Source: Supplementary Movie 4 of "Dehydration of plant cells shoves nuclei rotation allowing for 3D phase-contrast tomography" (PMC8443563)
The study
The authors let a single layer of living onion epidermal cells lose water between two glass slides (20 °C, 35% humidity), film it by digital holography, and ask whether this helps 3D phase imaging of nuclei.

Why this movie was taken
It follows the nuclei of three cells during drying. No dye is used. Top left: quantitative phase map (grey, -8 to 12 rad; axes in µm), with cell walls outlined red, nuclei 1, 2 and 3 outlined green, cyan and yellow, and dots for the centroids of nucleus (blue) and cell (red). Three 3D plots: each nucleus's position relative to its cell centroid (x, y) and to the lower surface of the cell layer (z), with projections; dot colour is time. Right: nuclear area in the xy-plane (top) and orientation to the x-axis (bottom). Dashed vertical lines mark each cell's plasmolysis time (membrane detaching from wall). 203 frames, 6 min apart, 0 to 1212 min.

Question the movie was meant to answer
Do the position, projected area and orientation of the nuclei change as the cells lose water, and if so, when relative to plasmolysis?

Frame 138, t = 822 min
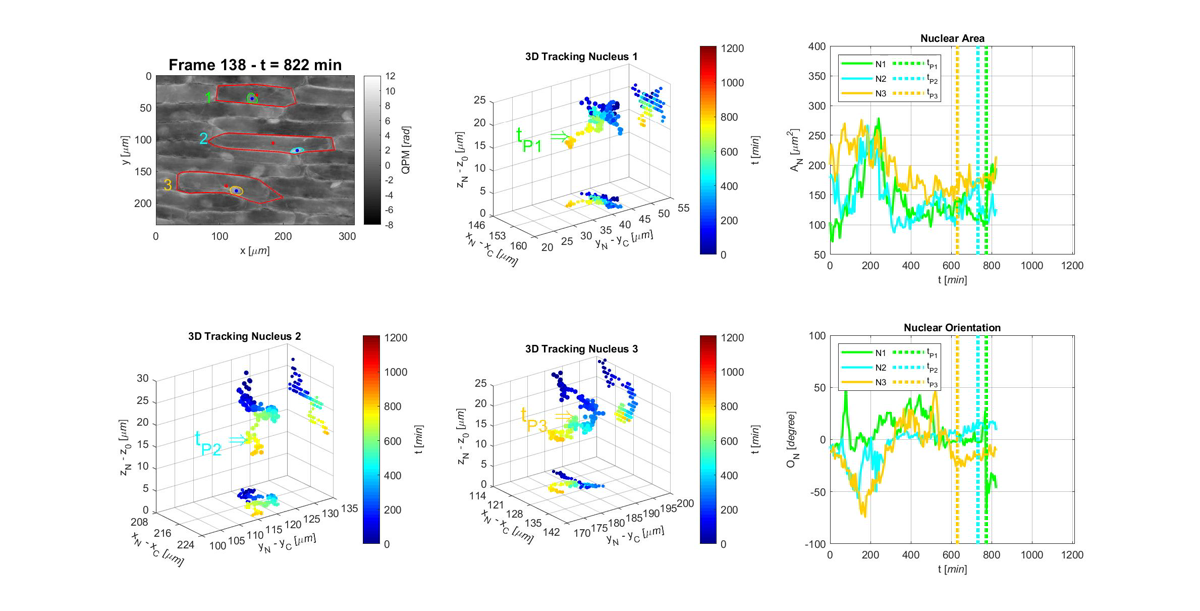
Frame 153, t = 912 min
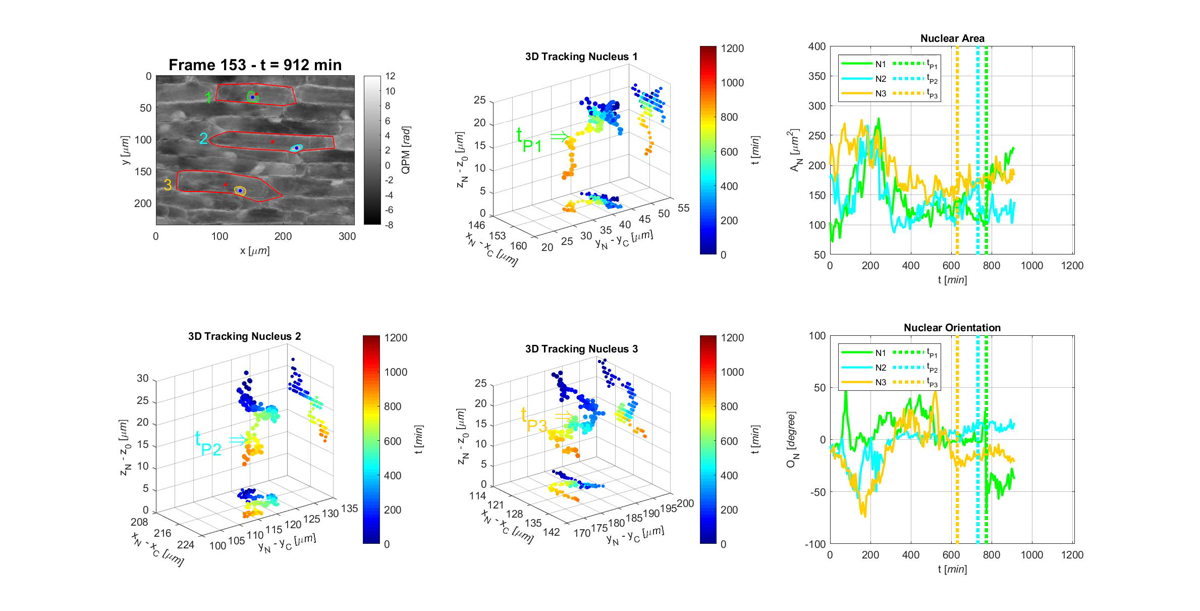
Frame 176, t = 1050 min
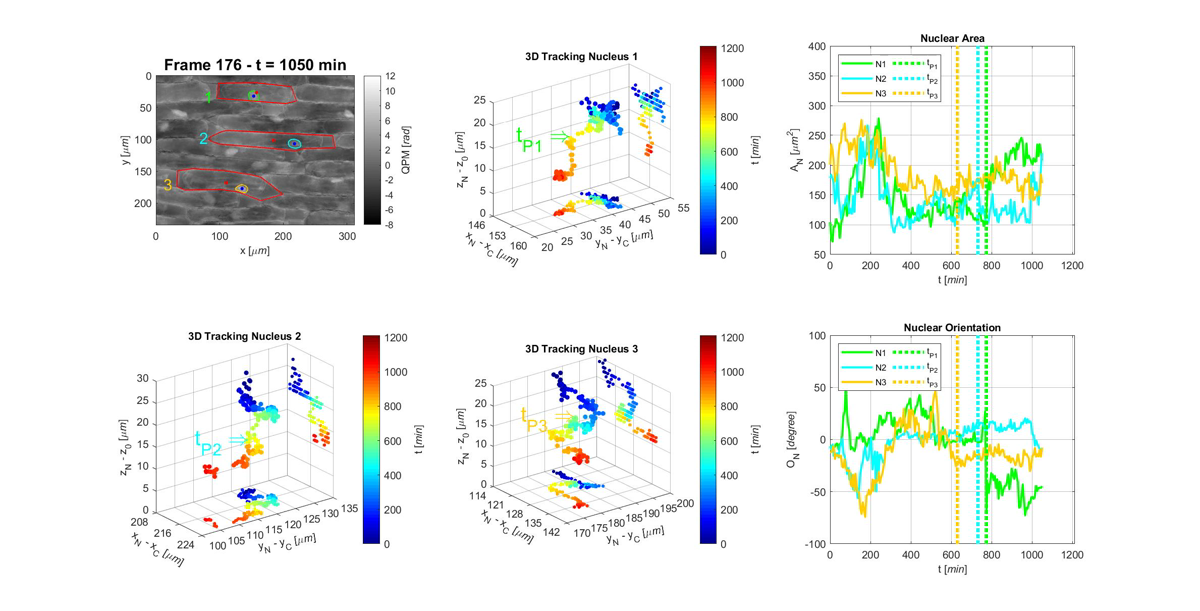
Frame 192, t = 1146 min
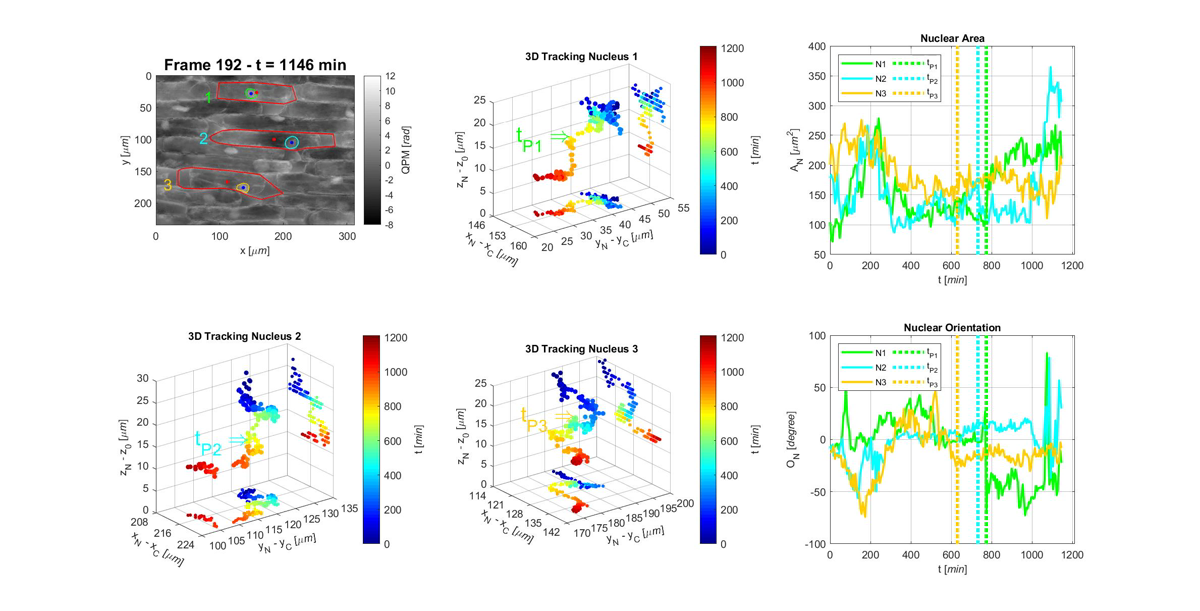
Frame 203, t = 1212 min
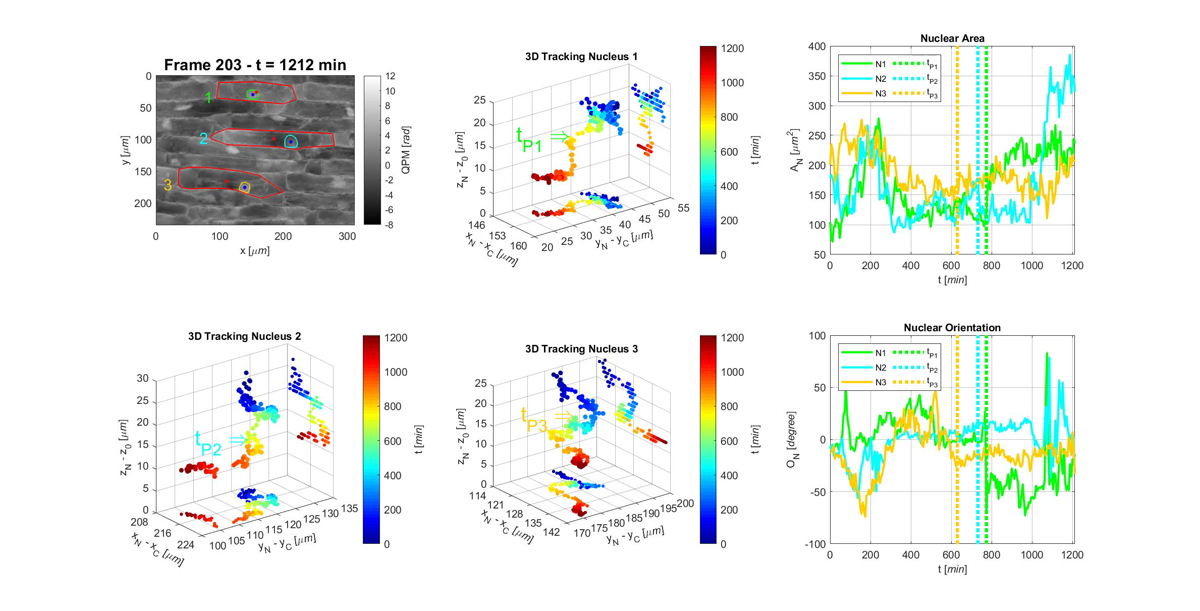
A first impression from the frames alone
Two nuclei in separate cells open from lens to oval within about 20 min, hours after plasmolysis. Seen, following the frame-by-frame notes: nucleus 2 jumps 4-5 µm off its wall between adjacent frames at about 984-990 min, some 260 min after its marked plasmolysis time, and an untracked nucleus opens at about 970-990 min. Inference: the delay means plasmolysis permits release but does not time it. A residual tether or contact may give way in each cell, and a shared mechanical step in the drying layer (slip, film rupture, wall relaxation) may trigger both. One pair could be chance.

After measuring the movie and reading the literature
One nucleus steps inward; its neighbour just rolls
In drying onion skin one nucleus really does step about 4-5 micrometres away from its wall hours after plasmolysis, but the nucleus next door that seems to open with it is only rolling, as it does all film long, and across six nuclei such events are no more synchronous than chance.

The claim that two nuclei are released together does not hold up. In six fitted nuclei, fast openings and fast moves fall no closer together in time than when each nucleus's events are shifted at random (p = 0.50 and 0.97 for two opening thresholds, 0.65 for moves). At least one of the other five nuclei would show an opening or move within three frames of the nucleus 2 step in 75% of shuffles, or a clear opening in 34%.

An onion epidermal nucleus is a flattened body pressed to the cell edge by the vacuole. What is real is that nucleus 2 leaves its wall. Its outline shifts 4.5 um between frames 165 and 166; independent fits give 3.0 to 4.3 um for that interval and about 8 um over frames 162-168. The field does not jump. The paper plots the same fall just before 1000 min without discussing it. This comes about 250 min after the plasmolysis mark of the cell. It is one nucleus.

Nucleus 2 does not open for good at that time. It thins to 7 um, touches 10.9 for one frame, returns to 8-9.4, and widens lastingly only at frames 175-178.

The neighbouring nucleus does widen at frames 163-167. But it was broad until frame 152, a lens by about 157, and narrows again at 172-174. It dims as it widens while contrast times area stays roughly level, apart from one low frame and some contaminated ones. A plate turning face-on does this. Its cell and position match the nucleus in Fig. 4, which the authors show rolling at 1.5-4 h, long before plasmolysis. On those frames my fit follows their published widths to about 1.6 um. It makes six openings in the film, so an opening does not mark a release.

Some facts point the other way. Both nuclei are thinnest at frame 163 and shift in the same image direction, and another nucleus opens weakly at frame 160. At the low threshold two of six nuclei open in the window, at the higher one only one. Nuclei 1 and 3 and nucleus A do nothing there. In one independent 20x film, two of twelve nuclei opened fast, far apart in time.

Why nucleus 2 moved is untested. A contact giving way, late local membrane detachment, or flow and transport in the shrinking protoplast all fit. The drawn membrane line moves 1.4 um at one place against about 1 um jitter, and nothing is labelled. Related plasmolysis work describes actin from nucleus to cortex and strands to the wall.

What remains is one plotted but undiscussed displacement in one nucleus, next to one episode of rolling that the paper already explains.

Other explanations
1. Shared mechanical trigger in the layer: about 5%. For: overlap within 4 frames, same image direction. Against: no excess synchrony in 6 nuclei (p 0.50-0.97); N1, N3, A show no event at 162-168; no field step.

2. Focus or frame artefact producing the overlap: about 5%. For: the authors refocus digitally with a contrast metric, and both N2 and U drop in contrast x area at frame 163. Against: A and N3 do not; N2 stays displaced; walls stay put.

3. Swelling or shape change rather than rolling: about 3%. Against: contrast falls as width grows; the authors also argue from oscillating area that nuclei do not deform.

Causes of the N2 step alone, not separable here: a contact or tether giving way (for: long stay at the wall, then a fast glide; against: motion starts at 163, and N2 made fast moves near frames 12 and 27, before plasmolysis); local late membrane detachment (for: author-drawn membrane line moves about 1.4 um inward at x=235, frames 164-165; against: jitter about 1 um and little change at x=222); flow or active cytoplasmic transport in a shrinking protoplast (nothing against; not tested).

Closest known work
Nearest: PMC8443563 (source, opened). Same: same nuclei, rolling explanation, N2 step plotted. Different: the step, its delay after plasmolysis, and timing between cells are not discussed. Left as new: only a description of one plotted step in 1 nucleus and a negative synchrony test in 6.
PMC4844282 (passages read): detachment of the protoplast, strands to the wall, actin from nucleus to cortex in plasmolysed Arabidopsis cells; no nuclear release step in the passages read; osmotic shock, not slow drying.
PMC5853952 (searched for nucleus): strands and ER in plasmolysis; nothing on nuclear displacement in the one passage returned.
PMC7284614 (abstract only): cutting Hechtian strands gave no visible change in cell morphology.

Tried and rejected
Global shift, residual and contrast traces for a frame jump: none at 162-168. Threshold segmentation of U and B: fails against bright walls, replaced by ellipse fits. Plotted N2 area by colour: curves overlap, unusable. Distance from ring to red cell dot: dot detection unreliable. Membrane line: too jittery to decide. My first chance estimate (about 30%) rested on hand-counted rates in 4 nuclei; it is replaced by the shuffle test in 6. Limits: the 3-frame median filter suppresses one-frame broadening such as N2 at 167; events depend on thresholds, so two are given; fit quality for N2 before frame 50 is modest (R2 about 0.5-0.65); C and N1 early positions were not checked by eye.

